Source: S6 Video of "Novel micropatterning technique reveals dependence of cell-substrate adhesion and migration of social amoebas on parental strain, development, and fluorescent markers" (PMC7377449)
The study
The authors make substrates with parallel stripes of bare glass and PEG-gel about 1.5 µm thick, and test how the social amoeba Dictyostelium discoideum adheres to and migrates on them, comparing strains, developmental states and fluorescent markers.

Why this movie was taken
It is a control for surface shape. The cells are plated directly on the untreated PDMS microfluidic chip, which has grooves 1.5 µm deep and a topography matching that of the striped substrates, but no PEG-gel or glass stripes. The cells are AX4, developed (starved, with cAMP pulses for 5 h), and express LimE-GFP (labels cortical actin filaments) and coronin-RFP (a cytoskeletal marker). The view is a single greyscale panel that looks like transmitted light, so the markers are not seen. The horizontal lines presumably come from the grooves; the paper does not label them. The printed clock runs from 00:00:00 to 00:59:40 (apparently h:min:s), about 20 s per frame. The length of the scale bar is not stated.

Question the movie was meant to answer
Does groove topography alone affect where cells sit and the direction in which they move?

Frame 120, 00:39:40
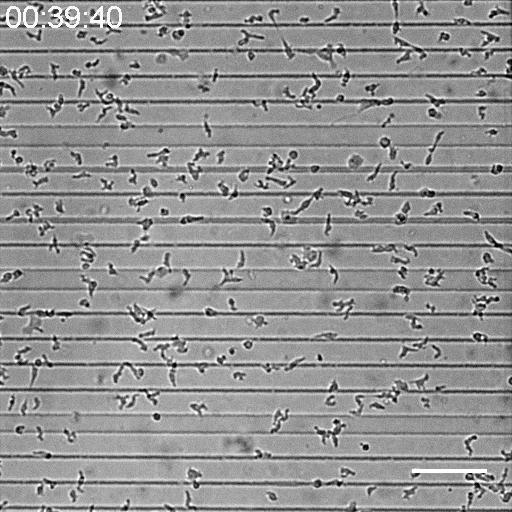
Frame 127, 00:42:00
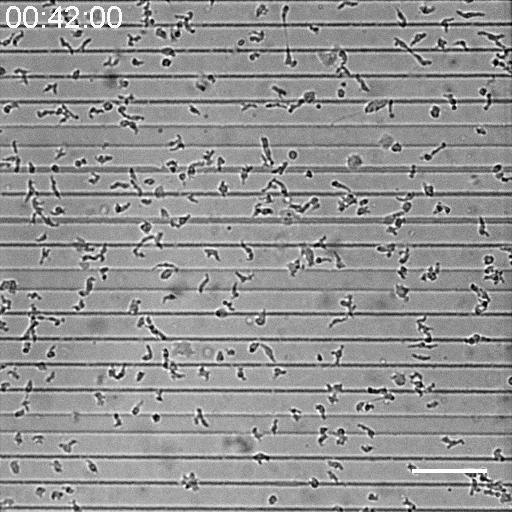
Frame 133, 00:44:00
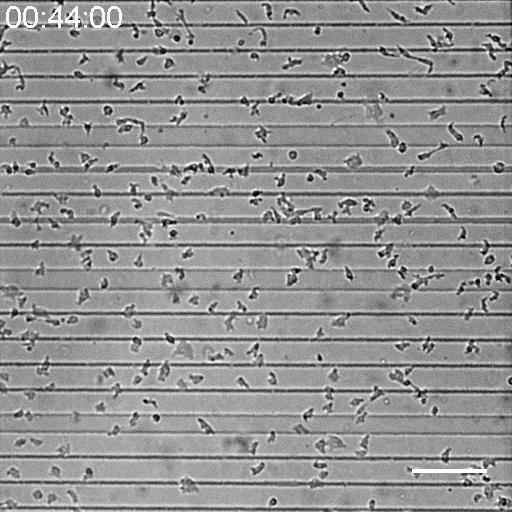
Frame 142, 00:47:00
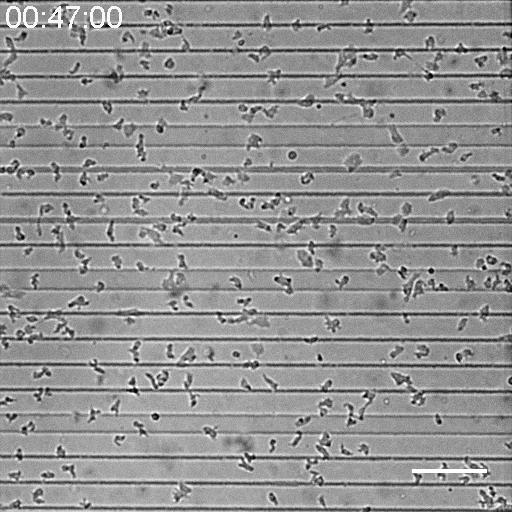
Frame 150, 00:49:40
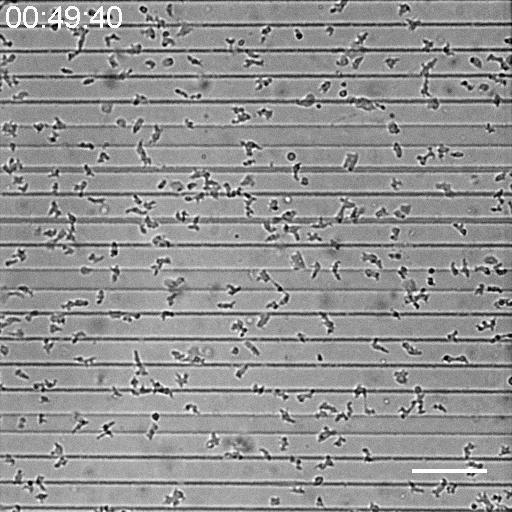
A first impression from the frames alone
Nearly unanimous surge across the grooves, travelling opposite to the cells' own movement. Seen: from about 40-42 min cells in the lower and middle field head toward the lower border. By 42:20-44:20 every tracked moving cell in the lower field does so, and the upper field joins at 44-46 min. Slowing and paling follow in the same order (44:40, 45:40, 47:00). Known: developed Dictyostelium relay cAMP and move toward the oncoming wave. Inference: the front spreads away from the side the cells move toward, which fits a relayed attractant better than passive transport. It also means the strongest guidance in this topography control is probably chemical and lies across the relief, so directional statistics pooled over the hour mix wave and non-wave periods.

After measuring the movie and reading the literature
Amoebae surge toward an oncoming signal wave
In one movie of starved amoebae on a grooved plastic chip, 108 of 113 moving cell tracks went the same way as an activity front swept across the field in the opposite direction, as expected when these cells pass on a chemical signal during aggregation.

Two limits come first. The movie has no cAMP reporter, relay mutant or suspended tracer, so the cause of the surge is inferred; and the evidence is one movie.

When Dictyostelium starves, cells release cAMP in pulses, neighbours relay them, and each cell crawls toward the oncoming wave. This movie is a control for surface shape: developed AX4 cells on a bare grooved chip. The first reader saw nearly all moving cells surge toward the lower border at 40-46 min while the surge spread upward.

The pixels bear this out. Aligned to the front, 108 of 113 moving tracks went down, against 41 of 77 before and 51 of 88 after. All four quarters of the field agree. About half of the 225 tracks moved enough to be counted, so this is unanimity among movers. The front travelled up and slightly right at 131 px/min (118-146), about 175-190 um/min; cells moved down and slightly left, nearly opposite. Slowing and paling followed about two minutes later. Drift and focus do not explain it.

It was not the only surge. At about 9 min 30 of 34 movers went down behind a front of similar speed, and at the end 40 of 46 in the lower third did so. Three other movies showed no such front, but are weak tests.

A relayed cAMP wave is the best explanation. Cells with a cAMP reporter move toward the source at the wave front, at about 7 um/min, and imposed waves give the same directional rule at comparable transit times. A diffusing pulse should slow, weaken and broaden; none of these was detected. Flow-carried attractant could still give a constant-speed front and remains open. Against the reading, intervals of 34 and 15 min are long, the front is about half as fast as in a check, and an upward bias at 14-26 min has no explanation.

The paper does not mention the waves, and no figure opened shows this experiment. Their effect on the control is modest: pooled steps were more along than across grooves in 0.527, 0.546 without the surges, and 0.380 in the main surge. So the warning about pooled statistics is right in direction, but 'minimal effect' stands. 'Strongest guidance' fits this movie only. The leftover along-groove bias sits close to groove lines and may be a detection effect. This is a clear, unreported event, but textbook behaviour.

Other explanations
1. Attractant spreading by diffusion without relay (about 0.04): predicts a slowing, weakening, broadening front. Test run: quadratic -0.01 (-0.10 to 0.05), amplitude and width trends include zero. Confidence limits allow modest changes.
2. Bulk flow carrying attractant, or flow-driven relay waves (about 0.08): advected waves travel with the flow at constant speed. Cannot be tested; there is no suspended tracer, and stuck specks do not show flow.
3. Cells carried by flow or stage drift (<0.01): drift <=0.15 px; cells move against the front.
4. Focus or illumination change (<0.02): groove contrast constant; paling travels.
5. Topographic guidance (<0.01) as cause of the surge: motion is across grooves, transient and one-directional.

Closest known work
Nearest: PMC10027319 (opened, passages): developed Dictyostelium with a cAMP reporter move toward the wave source at wave fronts, speed peaking near 7 um/min, random motion behind; early waves are infrequent, fast and wide. Same behaviour; here no reporter, and a grooved chip. Left as new: only its occurrence in this control movie.
PMC4272253 (opened, passages): imposed cAMP waves; cells move toward incoming waves when transit is 3-10 min per 850 um. Same rule; artificial waves.
PMC5874059 (opened, passages): waves in PDMS channels, 0.40-0.45 mm/min, about 6 min period; here slower and less frequent.
PMC3547869 (opened, passages): spreading after cAMP and synchronous changes in cell-substrate distance; related to the paling.
PMC4938087 (opened, passages): wave period and speed depend on F-actin and, for the cAMP response, on adhesion; no grooves.

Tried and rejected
First segmentation merged cells and was replaced by dark-spot tracking. Drift, focus and fixed-speck checks found no artefact. One band of the first surge failed to fit. The 49-60 min scan hit the edge of its range, so no third front speed is given. No front was found in the upward drift at 13-27 min (near-zero slowness). S5's rightward bias is not image drift (<=0.6 px) and shows no single front. Diffusive slowing, decay or broadening was sought and not found.

